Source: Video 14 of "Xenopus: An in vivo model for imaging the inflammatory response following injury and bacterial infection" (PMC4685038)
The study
The authors wound the tail fins of living, anaesthetised Xenopus laevis tadpoles (stage 46 or older) carrying fluorescent reporters for different myeloid (innate immune) cells, and film and track those cells after clean or bacteria-contaminated injuries.

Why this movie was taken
It belongs to the infected-wound experiments and is aimed at granulocyte-like cells. A 0.3 mm biopsy punch loaded with live E. coli was used to cut a hole in the fin of a lurp1:GFP larva; the wound is at the right. Green is GFP driven by the lurp1 promoter, which marks most myeloid cells, both granulocyte-like and macrophage-like, so colour alone does not separate the two. Grey is the transmitted-light image. The bacteria carry no stated label. Single panel; each frame is a flattened projection of 10 confocal planes, taken every 2 min. No clock or scale bar is visible in the frames supplied, and the start time after wounding is not stated for this clip. Black borders in the last frame suggest image alignment (not stated in the paper).

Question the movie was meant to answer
How do GFP-labelled myeloid cells in the fin behave over time around a wound contaminated with bacteria?

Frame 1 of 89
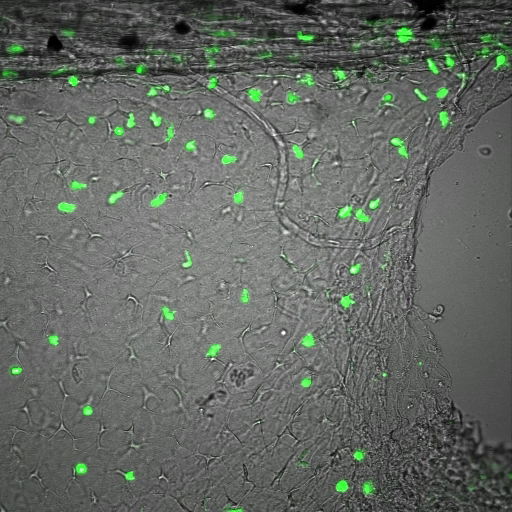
The tadpole tail fin is two thin epidermal sheets enclosing a loose, watery matrix, spanned here by star-shaped mesenchymal cells and a looping vessel that runs from the trunk muscle to the wound margin. Its transparency lets lurp1:GFP myeloid cells be followed one by one as they patrol or crawl through this matrix. In vertebrate wounds generally, damaged cells release hydrogen peroxide, ATP and chemokines, and bacteria add formylated peptides and wall components; myeloid cells sense these, polarise their actin and migrate in to engulf microbes and debris. The film tests how they do so when the punch also delivers E. coli, which cannot be identified here.

The fin has already been breached: its edge is ragged, with compacted, wrinkled tissue behind it and a crumpled, probably damaged mass along its lower part. Yet the labelled cells have not massed there. They are scattered through the fin, more densely near the trunk muscle, with only a few close to the cut. Many are elongated or lobed, as crawling cells are, while others are round and perhaps resting or newly arrived. A still cannot show direction, and GFP alone cannot separate granulocyte-like from macrophage-like cells. Small GFP specks near the margin may be cell fragments.

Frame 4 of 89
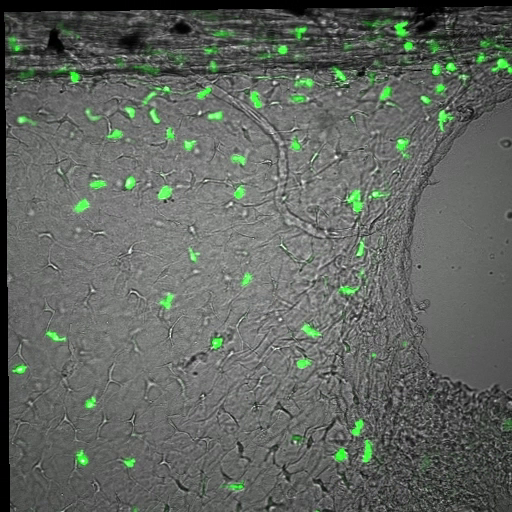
The myeloid cells are actively motile, but not yet converging on the wound. Over about four minutes most stay within roughly a cell length of their starting place and mainly reshape. Several round cells far from the cut have put out lobes or elongated, so my earlier "resting" label was too static. Such switching is probably driven by actin protrusion and rear contraction. A few cells below the trunk muscle have shifted slightly woundward, too briefly to show chemotaxis. Near the margin, neighbouring cells now touch or overlap, though a flattened projection cannot prove contact.

The fin itself is deforming: the vessel loop, mesenchymal cells and GFP specks near the cut shift together toward the muscle, as the crumpled mass spreads along the margin. The myeloid cells there are therefore partly carried. Fine creases reach farther into the fin, probably from tension as the wounded epidermis contracts, although passive buckling is possible. Dark material slides past the mesenchyme, suggesting it lies in or on the moving skin.

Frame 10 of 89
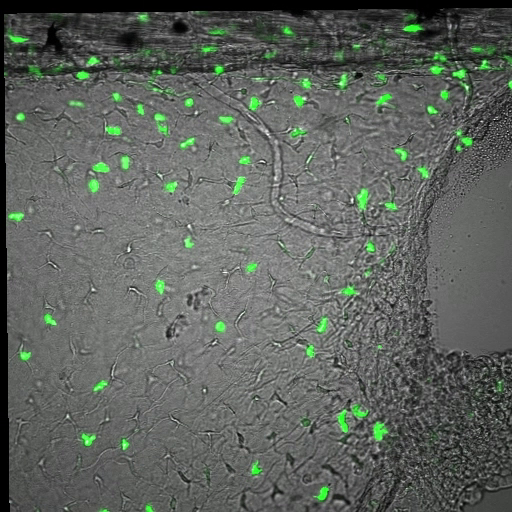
Recruitment remains local and modest over these eight minutes. Near the upper wound margin, two myeloid cells approach the cut: one stretches away from a labelled neighbour, and another reaches the edge beside small GFP pieces, possibly its own fragments. Those beside the vessel's end mostly reshape in place, perhaps because they already sense the margin or are sampling debris.

Farther away, many cells in the lower and trunkward fin shift about a cell length toward the muscle rather than the wound, while the mesenchymal cells among them barely move. This could be guided crawling, but the shared direction, also taken by the dark material, leaves open carriage by a sliding skin layer. One cell beside that material stretches, then rounds up, so rounding is a reversible phase of motility.

The creases fade and more of the vessel's end becomes visible, so the earlier tension has eased, arguing against steady contraction. Granular material now lines the upper margin too, probably loosened epidermis or debris; bacteria cannot be distinguished.

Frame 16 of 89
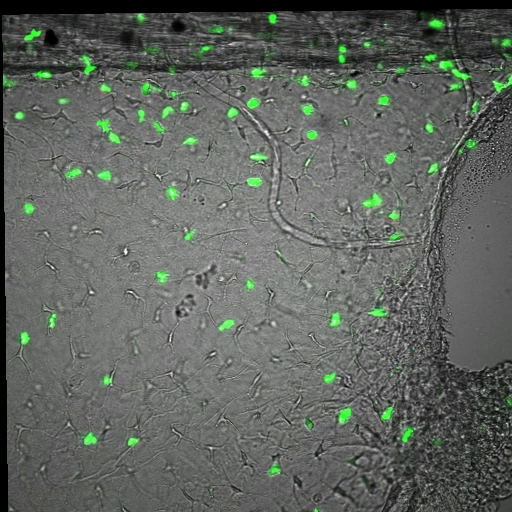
Woundward recruitment now becomes clearer, but only in cells close to the damage. Beside the compacted lower margin, two myeloid cells advance about a cell length toward the wound, farther than the neighbouring mesenchyme moves, while a third stays and reshapes. One of the advancing cells briefly branches, then draws in to a compact body, as if testing paths before committing. This fits graded attractants from damage or bacteria, although the margin itself carries cells: vessel end, GFP specks and edge shift outward as bunched tissue unfolds, probably through relaxation.

Another cell lengthens along the vessel's end; whether it lies on or inside the vessel is unresolved. The edge cell with small GFP pieces is fainter, through fragmentation or leaving focus.

Farther away, directions are mixed. Dark material again slides toward the muscle, but a nearby myeloid cell moves the opposite way, so skin carriage, which I left open, cannot explain all distant movement.

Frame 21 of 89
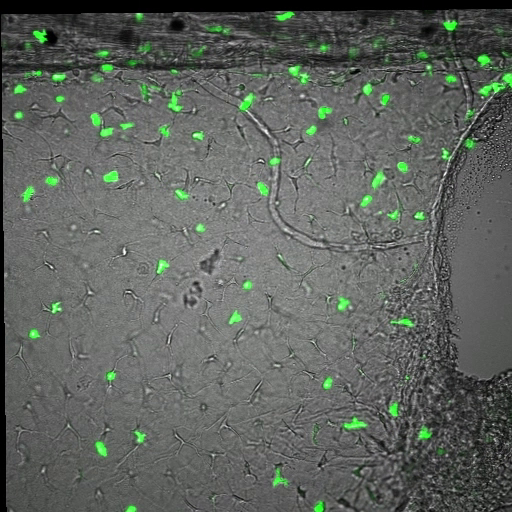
Recruitment is extending along the wound margin, though neighbouring myeloid cells still disagree on direction. The cell stretched along the vessel's end leaves it within minutes and crawls through open matrix toward the cut. That readiness to depart suggests it lay on the vessel, though exit from inside cannot be excluded. Another crawls along the margin itself, and three now cluster where the wound edge meets the trunk muscle. Beside the compacted margin, a cell advances farther than the tissue carrying it; a deeper one moves about as much as the unfolding mass, so it may be largely passive.

A cell between vessel and cut retreats, so any attractant biases migration rather than dictating it. The joined pair above the vessel's end stretches, then separates into two compact cells; earlier overlap makes transient contact likelier than division. Conversely, two cells meet over the vessel near the muscle, perhaps using its wall as a crawling surface. Most distant cells still wander, suggesting the wound signal is weak or absent there.

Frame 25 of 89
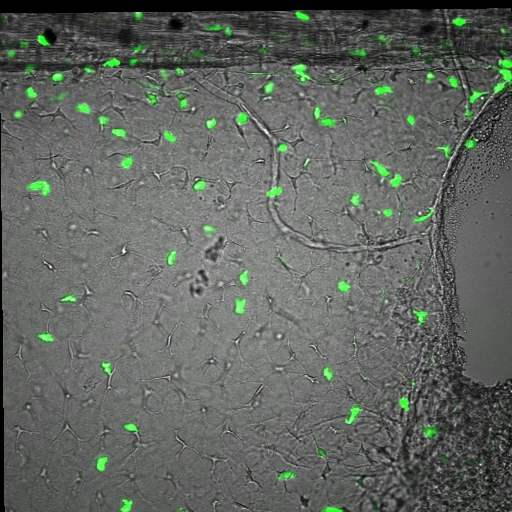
Myeloid cells beyond the vessel loop now show a woundward tendency, which weakens my claim that most merely wander. Over about six minutes, several advance up to a cell length toward wound and muscle while nearby mesenchymal cells stay put. The dark skin-borne material slides a similar way, so carriage may contribute, but unequal paths, reshaping and a few contrary movers point to active crawling as well.

The vessel does not block them. One cell reaches it from the far side and straddles it; moving across its axis, that cell is probably crawling outside the lumen. The pair over the vessel parts within minutes: one leaves, the other keeps near the wall. Elsewhere two cells meet, so contacts are brief and repeatedly remade.

At the wound, a compact cell near the vessel's end elongates onto the margin, and the spindle-shaped cell beside the compacted tissue outpaces the relaxing edge, then shortens. A neighbour retreats and cells on the upper margin stay, so recruitment remains piecemeal.

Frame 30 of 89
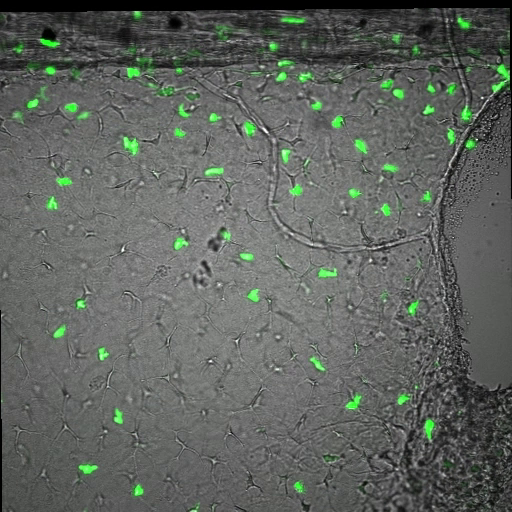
The woundward drift of distant myeloid cells continues, but between the vessel loop and the cut several cells retreat, so a simple rise in attractant toward the wound does not explain these paths. The cell straddling the vessel completes its crossing, strengthening the case that it crawled over the outside.

Nearer the wound, one of a separating pair heads back toward the muscle, and a cell below the vessel backs away. Beside the compacted margin, a cell stretches into a thin strand, then recoils without advancing, probably because its leading protrusion lost adhesion or its rear did not release. Others follow the margin toward the muscle, perhaps using the edge as a track.

Far from the wound, two cells converge while a joined pair separates; both paths suit brief encounters, though division of the latter is not excluded. One cell reaches the dark material, outpacing its small shift, but uptake is not evident.

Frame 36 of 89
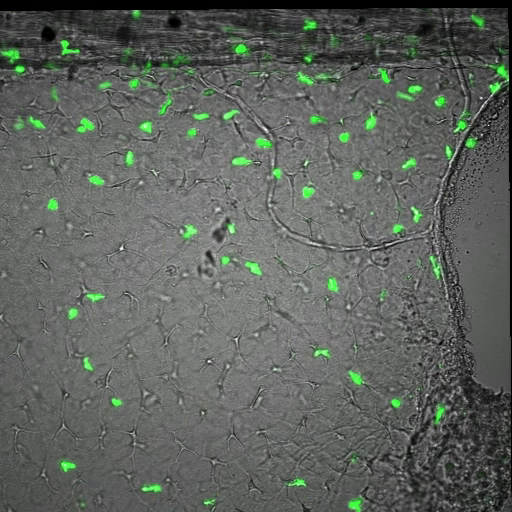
Recruitment gains ground cell by cell. Below the vessel's end, a myeloid cell crawls steadily to the wound edge, splits into a V of competing protrusions, then keeps one axis and lies as a spindle along the margin. A smooth, tube-like band, which the vessel's end joins, now lines the cut; it may be the rolled edge or another vessel, and either could guide the cell by contact, supporting the track idea. Just above the vessel's end, a cell stretches toward the margin, then gathers itself slightly deeper in the fin, so reaching out need not mean arrival.

Between muscle and vessel loop, several cells advance on the vessel while it and the nearby mesenchyme hold still, so this woundward drift is mainly crawling. One inside the loop goes the other way and stops on the vessel. In the lower fin, neighbours take opposing paths, suggesting weak or patchy guidance.

The cell beside the dark material stays there, partly shifting with it, and a second backs away from the wound to join; they may be sampling it. Far away, a touching pair separates while another meets, again favouring brief encounters.

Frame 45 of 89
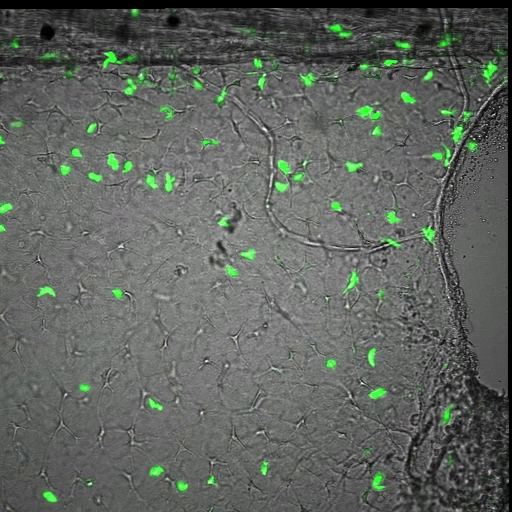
Recruitment continues in relays, with the vessel loop acting as a crossable waypoint. Over about 12 minutes three myeloid cells from its far side reach or slip past the wall and regroup on the wound-facing side, while one ahead of them advances steadily through open matrix. The still vessel and mesenchyme confirm active crawling, and the pause by the wall probably reflects adhesion there.

More cells now sit along the upper margin, but arrival is not capture. The spindle on the edge crawls back to the vessel's end and spreads into a branched shape, supporting guidance along the margin but not arrest. Another nears that junction, then retreats, while its neighbour flattens along the vessel.

Beside the compacted tissue, two cells meet, then one leaves toward the muscle and one heads woundward; contact obscures which is which. A cell within the mass reaches outward and recoils. One cell remains at the dark material while another leaves its vicinity, so it is not a strong attractant.

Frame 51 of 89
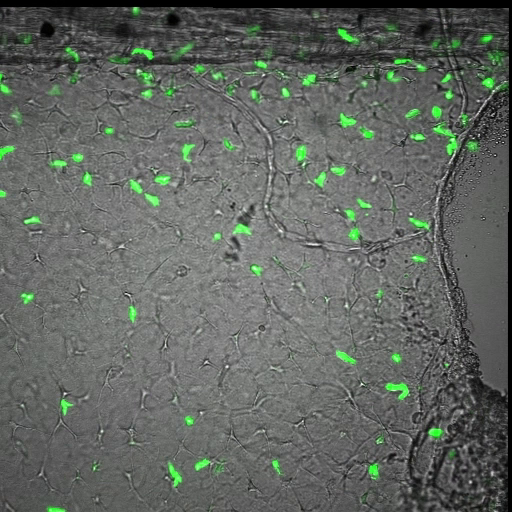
Myeloid cells keep gathering near the wound, but the drift stays reversible. The cell advancing ahead of the vessel group keeps going, though it gains only about a cell length in eight minutes. It is another cell, higher in the fin between vessel and cut, that turns back and touches the vessel group. Nearer the cut, the leader converges with a cell backing away from the margin, and a third crosses the vessel from the lower fin in the same eight minutes to join them. That third cell lay across the vessel's axis midway, again fitting crawling outside the lumen. Brief cell-to-cell attraction could explain this grouping, but chance encounters could too.

The branched cell at the vessel's end shortens and pulls inward, while its flattened neighbour apparently leaves the vessel and heads woundward. Near the upper margin some cells advance as others retreat. Below, three cells gain modest ground beside the compacted tissue, but the stretched cell within it rounds up and withdraws.

At the dark material, the resident cell appears to leave as a neighbour crawls in, suggesting transient sampling.

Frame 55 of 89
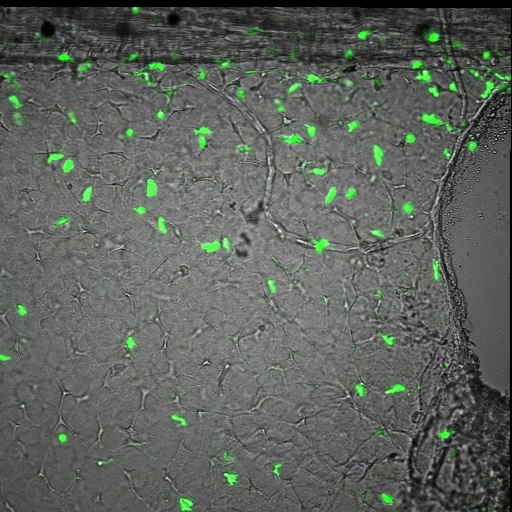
The local group beside the vessel breaks up within six minutes, so these myeloid cells make brief contacts instead of settling into a lasting cluster. Of the three grouped there, one heads back toward the muscle, one edges woundward along the vessel, and the third backs onto its wall and puts out several lobes, probably as adhesion replaces polarised crawling. Farther up, one labelled body resolves into two that part; overlap seems likelier than division, as cells had just regrouped here.

At the wound, the cell below the vessel's end reaches the margin and stretches parallel to it, supporting contact guidance, while the one at the vessel's end retreats and rounds up. Beside the compacted tissue, cells mostly reorient or travel along the damage, with little net gain.

The two cells at the dark material meet, then separate away from the wound while that material slides slightly the other way, so they are crawling rather than carried.

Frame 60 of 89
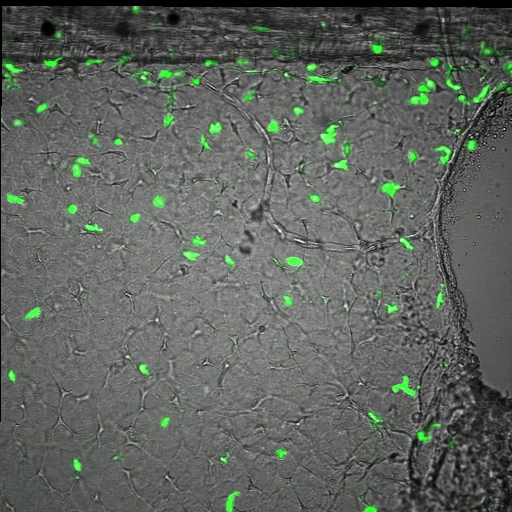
The myeloid cells are using fixed structures as footholds, but attachment proves brief. Nearer the wound, two cells approach the same star-shaped mesenchymal cell, line up along its process, then merge into one branched labelled body. They probably share it as a scaffold; overlap or close contact is likelier than fusion.

The lobed cell I described as swapping crawling for adhesion was only pausing: it soon leaves the vessel wall for the lower fin. Its neighbour follows the vessel woundward, then turns across it near the end. The spindle on the margin travels more than a cell length along the edge toward the compacted tissue, the clearest support yet for edge guidance.

Pulling the other way, a large cell leaves the upper margin and joins a tight group beneath the trunk muscle, so cells also gather away from the cut. Beside the damage, one cell spreads three arms while another backs partly out of the mass. Two cells inside the vessel loop pass in opposite directions, suggesting that local cues or individual polarity outweigh any shared gradient there.

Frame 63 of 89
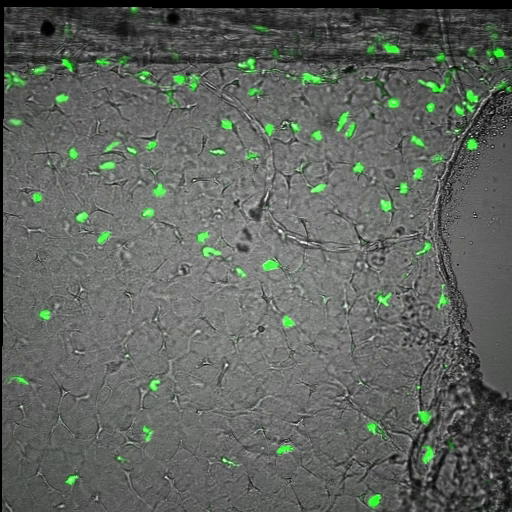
The far-field myeloid cells now share a direction again: over about four minutes many on the trunkward side of the fin, including a previously touching pair, advance up to a cell length toward the wound, while the vessel and mesenchyme hold still. This favours active crawling on a weak, long-range bias. One large cell below the vessel moves the opposite way, toward the dark material.

Nearer the cut, contacts are breaking. The merged body on the star-shaped mesenchymal cell splits, one cell staying on its process, which supports overlap over fusion. The group beneath the muscle disperses too, so it was not a stable swarm.

Beside the compacted tissue, the three-armed cell stretches along one axis, then contracts into a compact body at the damage, probably after one protrusion won. The cell crossing the vessel's end reaches the margin and aligns near it. Higher up, a margin cell stretches and pulls back into the fin; faint GFP left at the edge may be a fragment or another cell.

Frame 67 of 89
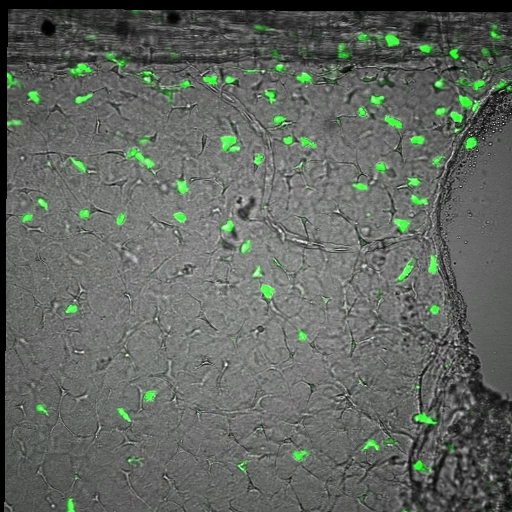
The woundward bias persists and now shows best inside the vessel loop. There, one myeloid cell crawls about three cell lengths toward the cut in six minutes without reversing, while vessel and mesenchyme hold still. Cells trunkward of the loop also advance, and three pass the dark material as it slides the opposite way, strong evidence against skin carriage. Probably each cell holds a stable leading edge under a weak attractant, since a few still go against the trend, including one in the lower fin.

Contacts remain brief: two neighbours just past the vessel meet and part, and the pair above them briefly bunches with a third cell.

Nearer the wound, the cell on the star-shaped mesenchymal process leaves it for the vessel's end. A branched cell below becomes a spindle and approaches the margin, where another slides along the edge, again fitting guidance. Beside the compacted tissue, one stretches in place and another backs off slightly, so contact with damage does not ensure entry.

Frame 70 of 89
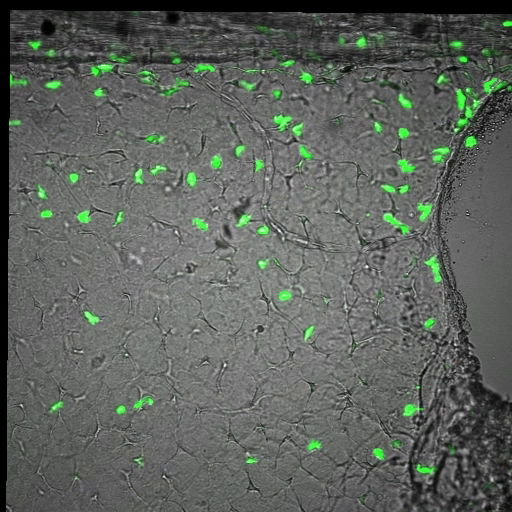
The woundward bias now carries whole neighbourhoods between the vessel loop and the cut, where earlier retreats had argued against a simple gradient. Within four minutes, four neighbouring myeloid cells there crawl about a cell length toward the wound while mesenchyme and vessel hold still. Just beyond them two cells converge head-on, one advancing and one backing off, so cell-to-cell cues or individual polarity may still override the wound signal.

At the margin, the spindle below the vessel's end briefly branches, then joins the cell already on the edge as one labelled body, probably by overlap. Higher up, another cell reaches a margin neighbour, and one nears the edge before turning along it.

On the trunkward side of the loop, a cell spreads beside the dark material, then moves past it as its neighbour reaches the vessel wall. A touching pair there parts, the larger cell retreating. By the compacted tissue, one cell withdraws and another merely reorients, so local retention remains weak.

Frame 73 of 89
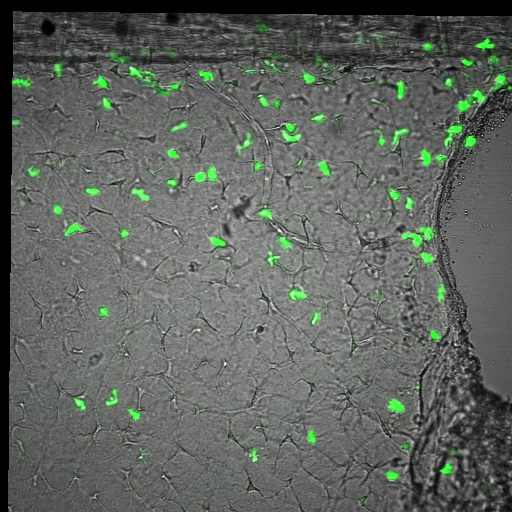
Myeloid cells now gather where the vessel's end meets the wound edge. Within four minutes, one cell stretched above the vessel reaches this junction and spreads into a curve, as a margin cell slides down to meet it. The joined body on the edge separates in opposite directions along the margin, supporting overlap and edge guidance; one half moves toward the junction. Convergence could reflect locally stronger damage or bacterial cues, or simply meeting tracks.

Beside the compacted tissue, one cell crawls more than a cell length deeper into the mass while the surrounding tissue barely moves, and another advances behind it. Damaged tissue is therefore penetrable, although a neighbour backs away and no uptake is resolvable.

Supply continues from the trunkward side of the loop: one cell completes its vessel crossing as the next reaches the wall. Just beyond, a lobed body resolves into two cells while a third heads woundward. In the lower fin, cells still oppose one another, so the distant bias remains uneven.

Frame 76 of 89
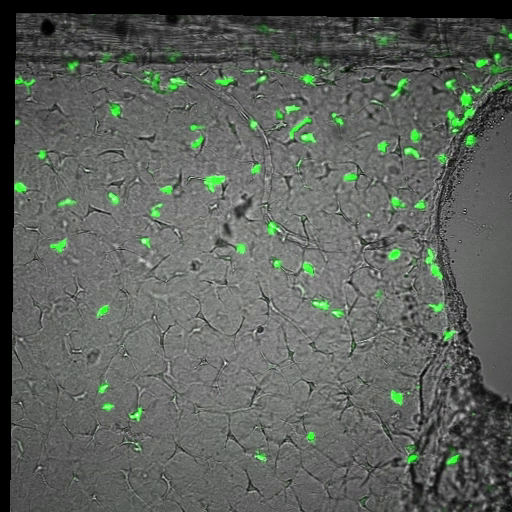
The gathering at the vessel's end is already dissolving, so this junction is a meeting of tracks more than a trap. Within four minutes, the myeloid cell that had curved across it straightens, rounds up and backs more than a cell length into the fin. The two margin cells slide past it along the edge toward the compacted tissue, ending nearly end to end. This again fits contact guidance, with no sign of lasting retention by local bacterial cues. Farther up, cells crowd more tightly on the margin, although one just inside it retreats.

Supply from the fin continues: below the vessel, two neighbours advance in tandem more than a cell length and a third leaves the wall behind them, while mesenchyme and vessel hold still. They probably read the same weak attractant. Another follows the vessel woundward, as one passes the dark material.

At the compacted tissue, one cell crawls up to the damage boundary, while the cell inside mostly reorients. In the lower fin, two cells pass in opposite directions.

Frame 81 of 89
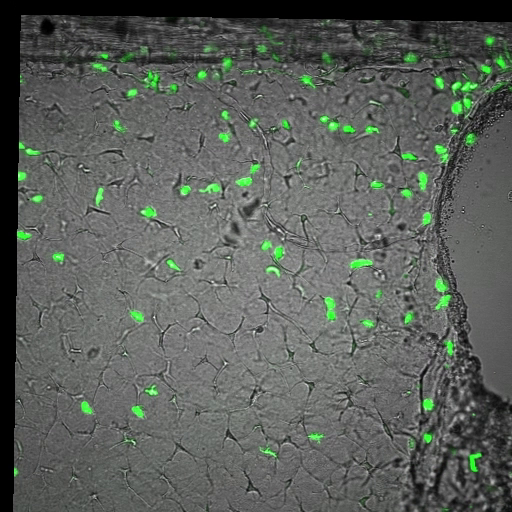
The woundward bias is now delivering myeloid cells to the upper margin. Over about six minutes, most of those between the vessel loop and this edge advance, against a still vessel and mesenchyme; two reach the margin. One bends into an L around a star-shaped mesenchymal cell's process, then straightens past it, probably testing paths around an obstacle. Near the muscle, four cells fall into a loose single file, perhaps sharing a track or cues from one another.

Supply continues: cells trunkward of the loop approach the vessel, and one leaves its wall. The tandem pair separates as its leader moves on and a third cell catches the follower.

Retention remains selective. One cell below the vessel's end steadily retreats as a spindle, another leaves the margin, and the two edge cells slide toward the compacted tissue. There, one cell enters its border and the deeper cell pushes farther in, bending sharply. This strengthens the evidence that damage is penetrable, without showing phagocytosis.

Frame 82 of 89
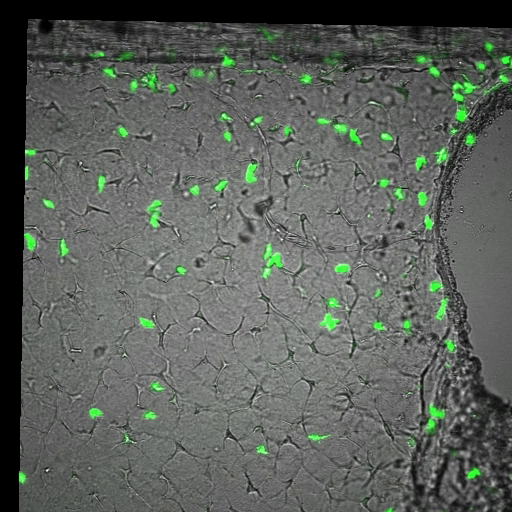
Myeloid cells drift woundward again far from the cut, but this step cannot be credited to crawling alone. Over two minutes many in the trunkward fin shift up to about a cell length while the mesenchyme holds nearly still, yet the dark skin-borne material now slides the same way. My recent argument against carriage therefore does not cover this interval, although unequal paths and reshaping still point to active motility.

On the trunkward side of the loop, two cells beside the vessel wall become one labelled body, probably overlapping; below the bend, three bunch together.

Nearer the wound, the single file loosens as its leader reaches the star-shaped mesenchymal cell. The spindle below the vessel's end keeps retreating and shortens into a compact body, while a neighbour spreads several lobes, perhaps losing a single leading edge. Beside the compacted tissue two cells converge almost to contact. The bent cell inside the mass becomes compact after a small shift, so its bend was a transient crawling shape; uptake remains unresolved.

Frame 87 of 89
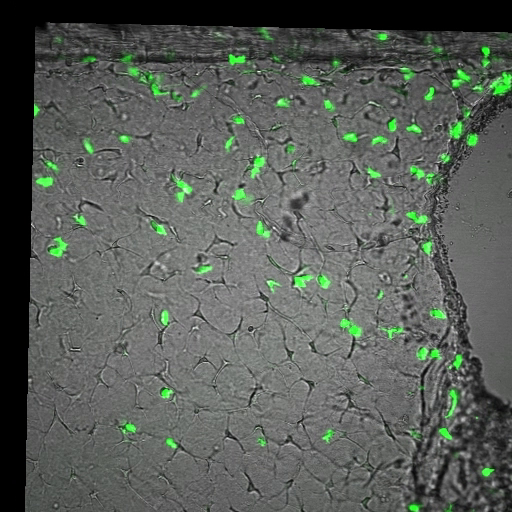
Woundward drift continues in the trunkward and lower fin over these six minutes, by up to about two cell lengths, while the lower mesenchyme holds still; tissue around the loop is jolted slightly the other way, so it cannot have carried these cells. The dark material slides about as far woundward, so skin carriage may still contribute. Nearer the cut, unequal and opposed paths show active crawling. The three bunched cells part: one returns to the vessel wall, one lags, and one advances to meet a neighbour backing toward it.

The many-lobed cell compacts and moves woundward with its neighbour onto a mesenchymal process, so its lobes were a pause, not lasting loss of polarity. Higher up, a cell stretches thin along another process, then recoils with little gain.

Along the margin, several cells slide toward the compacted tissue; two briefly join at its border, then separate, again fitting edge guidance. Within the damage, the paired cells part, one stretching along the mass, while the deepest cell moves about a cell length farther in. A bright group now fills the wound's corner by the muscle, perhaps local accumulation, though overlap hides individual cells.

